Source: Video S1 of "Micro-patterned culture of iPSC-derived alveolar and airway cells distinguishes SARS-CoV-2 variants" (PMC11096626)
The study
The authors seed lung progenitor cells (CPM+), made stepwise from human iPSCs, onto plates with round adhesive spots (100 or 200 µm across) surrounded by a nonadhesive coating. They differentiate the colonies separately towards alveolar or airway epithelium and use them as infection models for SARS-CoV-2 variants.

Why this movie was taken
It is part of the description of the airway cultures. Progenitors were cultured in PAL medium (PneumaCult-ALI with hydrocortisone, heparin and the γ-secretase inhibitor DAPT), intended to promote multiciliated airway cells. The legend gives 14 days of culture. The view is a single panel with one round colony in grayscale transmitted light (apparently phase contrast); no fluorescent marker is visible. Which iPSC line and spot diameter were used, the frame interval, the playback speed and the scale are not stated for this movie; there is no clock or scale bar.

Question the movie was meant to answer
After culture in airway medium, is there any ciliary movement in a living colony, and if so, where in the colony?

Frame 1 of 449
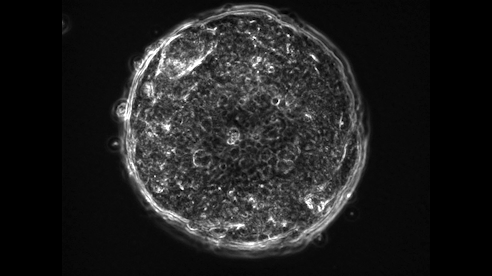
The colony is a living sheet of human airway epithelium, confined to a disc because its cells, seeded as CPM+ lung progenitors, can attach only to the round adhesive spot. Airway medium pushes these progenitors toward airway fates, and DAPT biases that choice: Notch signalling normally holds cells back from the multiciliated fate, so blocking γ-secretase releases them. In other airway epithelia, such cells then multiply their centrioles, dock them under the apical membrane as basal bodies and grow hundreds of motile cilia. Dynein motors slide the microtubule doublets within each cilium, and the cilia typically beat several to more than ten times a second, moving fluid and mucus.

The colony now fills its disc and looks intact. Small, tightly packed cell outlines are clearest in the centre, while the margin is thick and layered, probably where the tissue curves up at the adhesive boundary. Near that margin, a sharply bordered lens-shaped region could be a fold or a fluid-filled lumen, and rounded, probably shed cells cling outside the rim. Phase contrast does not resolve individual cilia here, and a still cannot show beating. The test is whether fast, repeated, local flicker appears against otherwise stationary cells, and whether it favours the rim or the centre.

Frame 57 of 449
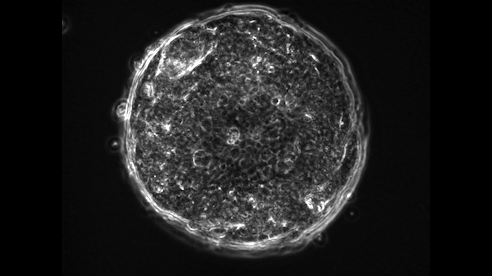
Several small groups of cells in the inner part of the epithelium are already moving something at their surface, and they do it fast. Their texture differs from one frame to the next, while the tissue between them, the rim and the lens-shaped region stay in register, so neither contraction nor stage drift explains it.

The largest active patch is the group of rounded outlines between the centre and the margin. Smaller ones are the oval outline and the dark-centred cells on either side of the line from that patch to the granular central body, the small ringed cell with its bright neighbour, the partial ring across the centre, and a fainter group beyond the granular body. Each small site is about the size of one or a few cells.

A change that is complete within one frame is not growth or remodelling. Motile cilia beating above anchored cells are the probable cause, because they repeatedly alter the light path without moving the cells. The cilia themselves are not resolved. All the sites lie in the inner zone and none at the rim.

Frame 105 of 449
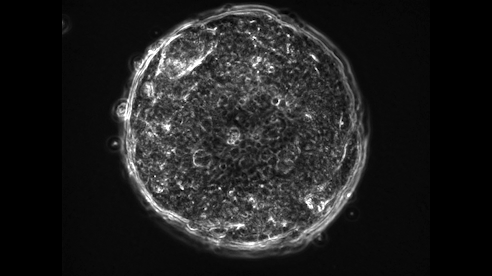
The active cells are not just flickering but repeating, which is what beating cilia should do. The oval outline near the granular body returns to a similar state about every three to four frames, the dark-centred cells beside that body about every three, and the small ringed cell and the partial ring across the centre about every two and a half. A drifting mucus flake or jiggling debris would wander irregularly, so this rhythm argues for a motor-driven beat. With so few frames per cycle, the true beat could be faster than it appears.

The large patch between the centre and the margin switches between a brighter fill and a clearer ring within single frames, around fixed cell borders. No single rhythm dominates it, probably because several cells beat at their own rates.

Nothing is visibly carried across the colony, so there is no evidence of directional flow. Patches beating out of step would stir locally without transport, although free particles that could reveal flow are lacking over the cells.

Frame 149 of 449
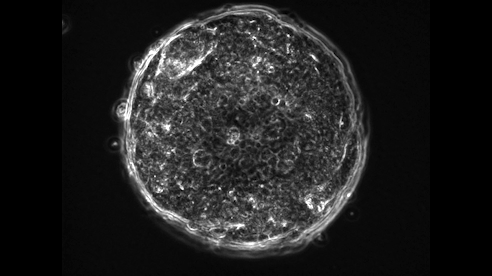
The same inner groups of cells keep beating at their own rhythms while the epithelium under them holds still. In the large patch, the ring and its bright interior brighten, break up and return from one frame to the next. The mesh of small cell borders beside it, meeting in Y-shaped junctions, stays visible and in register whichever state the ring is in, so the ring is not dissolving into it.

The partial ring across the centre is active too. Its bright arc holds its outline, but the edge and interior fluctuate several times more than the surrounding tissue, again about every two and a half frames. Its stable contour probably marks a cell or small dome edge, with the moving part at its surface.

A focus change would affect the lens-shaped region and rim as well, and these do not take part. Cilia over anchored cells fit best, perhaps with a thin layer of mucus moving above them. Nothing is carried away.

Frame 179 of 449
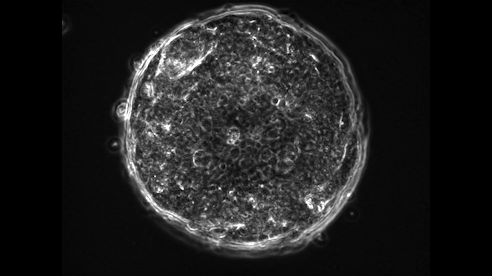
The active cells continue without pause, and each site returns again and again to earlier states, as a repeating stroke would. In the large patch the rounded outline is filled, open or smeared on successive frames, so its distinct form at the end is one phase of a fast cycle rather than a recovery. Repetition this quick rules out one-way remodelling, such as a cell being extruded or a lumen swelling.

The oval outline keeps a period of between three and four frames, the dark-centred cells about three, and the small ringed cell and partial ring about two and a half. Different rates in neighbouring groups mean that each has its own motor; a shaking stage or a pulsing lamp would impose one rhythm on all of them.

The granular central body changes its internal texture slowly as well, over tens of frames, and stays attached. The lens-shaped region and rim stay in place. Without a frame interval these periods cannot be turned into a beat frequency, and the cilia are still inferred rather than seen.

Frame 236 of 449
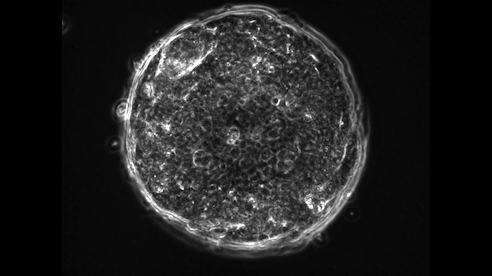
The beating groups run steadily, as motile cilia would while dynein keeps using ATP: the size of the fluctuation at each site is about what it was earlier. The rounded outline in the large patch keeps switching between brighter and emptier forms around cell borders that stay fixed, which places the motion at or above the apical surface, or inside a small lumen.

The oval outline beyond the granular central body is a clear active site, repeating about every three to four frames, and the dark-centred cells next to that body repeat about every three.

The granular body itself trembles slightly, in step with those dark-centred cells and not with the other groups. This supports the earlier idea that cilia rock it: probably shed cells or mucus-bound debris stuck beside a beating patch, though light scattered from its neighbour could add to the effect. It does not come loose, and nothing is transported over the colony. At the margin, attached rounded bodies shift or change shape only slowly, over tens of frames.

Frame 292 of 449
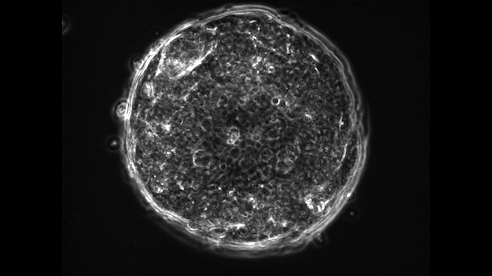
Beating remains confined to the inner half of the colony's radius, in six groups of cells that together cover only about 3% of its area. Outside them, from mid-radius to the rim, no group of comparable activity appears. Within the large patch, different parts keep different rhythms, so it is probably a cluster of several ciliated cells that are not synchronised. Each small group, one or a few cells across, has a steadier rhythm of its own.

Such a scatter fits uneven differentiation: only some progenitors have become working multiciliated cells, even with Notch blocked. In other airway epithelia, Notch sorts neighbouring cells into secretory or multiciliated fates [PMC10202488], so cells that have not matured or have taken other fates are expected between them.

The rim is thick and bright and probably curves up, so its apical surface may be seen edge-on or out of focus. Central activity therefore does not exclude cilia at the edge, but none are detected there.

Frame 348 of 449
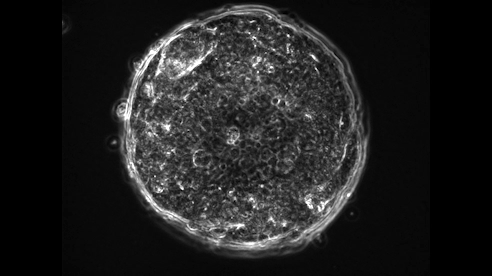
All six inner groups of cells are still active, with no sign of running down, as expected of cilia powered by continuous ATP use in dynein. The ring in the large patch passes between a complete outline, brighter arcs and a filled form within single frames, so its look at any one moment shows only a phase of the movement.

The partial ring across the centre is not a quiet counterpart. Its outline looks constant because the bright arc is fixed, but the edge and interior still fluctuate several times more than ordinary tissue, about every two and a half frames. Both rings may be small domes, lumens or groups of cells carrying cilia; which of these is a guess.

The oval outline repeats about every three to four frames, as before. The lens-shaped region and rim, which lack this motion, are the useful still references: focus or lamp noise would affect them too. Individual cilia are unresolved.

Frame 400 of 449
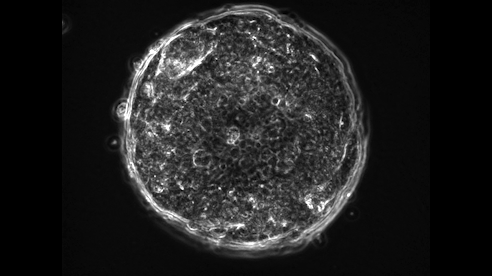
The inner groups of cells keep beating, with the same strength from each new picture to the next. Many pictures here are shown twice or more, so the apparent pauses belong to the recording and not to the cilia. In the large patch the rounded outline is still present among fixed cell borders at the end; its fainter look is one state of a rapid fluctuation.

The small ringed cell and the bright spot beside it form a strong site, with changes nearly as large as those of the main patch. The partial ring, the oval outline and the dark-centred cells also remain active. Several ciliated groups are therefore scattered through the inner zone, each on its own rhythm.

Slower changes are seen in rounded bodies attached outside the rim, where one near the lens-shaped region gradually brightens over tens of frames. That is probably a shed or blebbing cell changing shape or tilting, quite unlike the fast repeating motion. The rim itself is still, and nothing is carried across the surface.

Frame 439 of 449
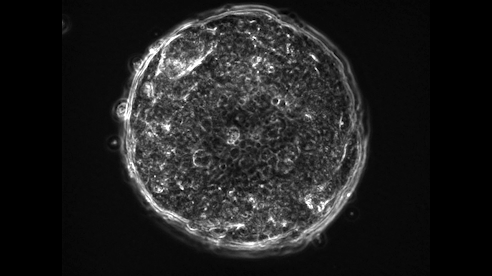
The inner epithelium is still beating in all six places, and the cells beneath have not moved. In the large patch the ring's form changes from frame to frame with no net change. The small ringed cell and its bright neighbour vary strongly and rhythmically, about every two and a half frames, so this is a second clear site rather than a focus effect. The partial ring across the centre keeps a similar period, while the oval outline repeats about every three to four frames.

The granular central body trembles in partial step with the dark-centred cells beside it, again as though it were rocked by them. The other groups are not locked together, so there is no sign of a wave coordinating beating across the colony.

The evidence therefore favours motile cilia in scattered groups within the inner half of the colony. The rim shows none, but its thickness could hide them. Individual cilia, true beat rate and directed flow remain undemonstrated; faster imaging or staining for acetylated tubulin could test this.

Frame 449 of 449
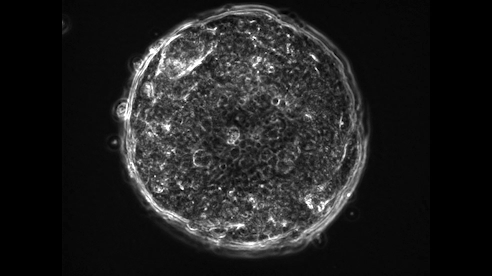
The inner groups of cells beat on to the last frame, and consecutive pictures show how quick the motion is. In the large patch the rounded outline changes between broken arcs, a filled form and a clear ring from one new picture to the next, while the mesh of cell borders beside it stays in register. Something at the apical surface, or in a small lumen, is moving back and forth too fast for growth or remodelling.

The other sites change over the same frames: the small ringed cell with its bright neighbour, the oval outline, the dark-centred cells, the partial ring across the centre and, more faintly, the group beyond the granular body. The rim and lens-shaped region do not, so a focus change across the colony does not explain it.

Motile cilia on scattered cells of the inner zone are the most likely answer. Without a frame interval no beat frequency can be given, and the cilia themselves are unresolved.

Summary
The colony is a disc of human airway epithelium anchored to an adhesive spot. Airway medium drives its cells toward airway fates, and DAPT blocks Notch signalling to favour multiciliated cells. In such cells, dynein uses ATP to bend cilia above an apical surface that junctions hold still. That is what the movie appears to show. The tissue neither spreads, contracts nor visibly remodels from frame 1 to 449, while six groups of cells in the inner half of the radius fluctuate from each new frame to the next. The largest is a patch between centre and margin; the others are one or a few cells across. Together they cover about 3% of the colony. Several repeat rhythmically: an oval outline about every 3.7 frames, dark-centred cells beside the granular central body about every three, and a small ringed cell and a partial ring about every two and a half. The strength does not fade. Rounded bodies attached outside the rim change too, but slowly, over tens of frames. The cilia are not resolved, and elapsed time is unknown.

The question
The movie shows fast, repeated, local movement in a living colony, very probably ciliary, in scattered groups of cells around the centre and out to about 40% of the radius. Adjacent frames already differ at these sites as much as distant ones do, while the cell borders beside them, the lens-shaped region and the rim stay still, so drift, focus and lamp noise do not explain it. Rhythms that differ between sites argue against shaking and against debris jiggling at random. No such motion is detected at the rim, though its thickness and tilt could hide it. Mucus or loosely held material moved by cilia may be part of what is seen.

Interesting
First, the groups beat at different rates, and parts of the large patch differ from one another, so no coordinating wave is evident. In other iPSC-derived airway cultures cilia beat at about 6.5 to 11 times a second and their synchrony was also incomplete [PMC4720023]. Here the apparent periods are so short that they could be aliased. High-speed imaging with a known frame interval would give the true rates. I am confident of the rhythm, less of its value.

Second, activity is confined to the inner half although all cells share the same medium. Multiciliated differentiation may be patchy or favoured by position, or cilia near the edge may be immature or out of focus. I am confident of the confinement, not of its cause. FOXJ1 and acetylated tubulin staining across many colonies, with imaging at several depths, would separate these.

Third, nothing is visibly carried across the surface, yet the granular central body trembles in partial step with the beating cells beside it and not with the other groups. Cilia probably rock it without freeing it, although light scattered from its neighbour could contribute. The active areas may be too small or too poorly aligned for transport, or there may be no free particles to reveal flow. Tracking added beads and mapping basal-body orientation would test it.

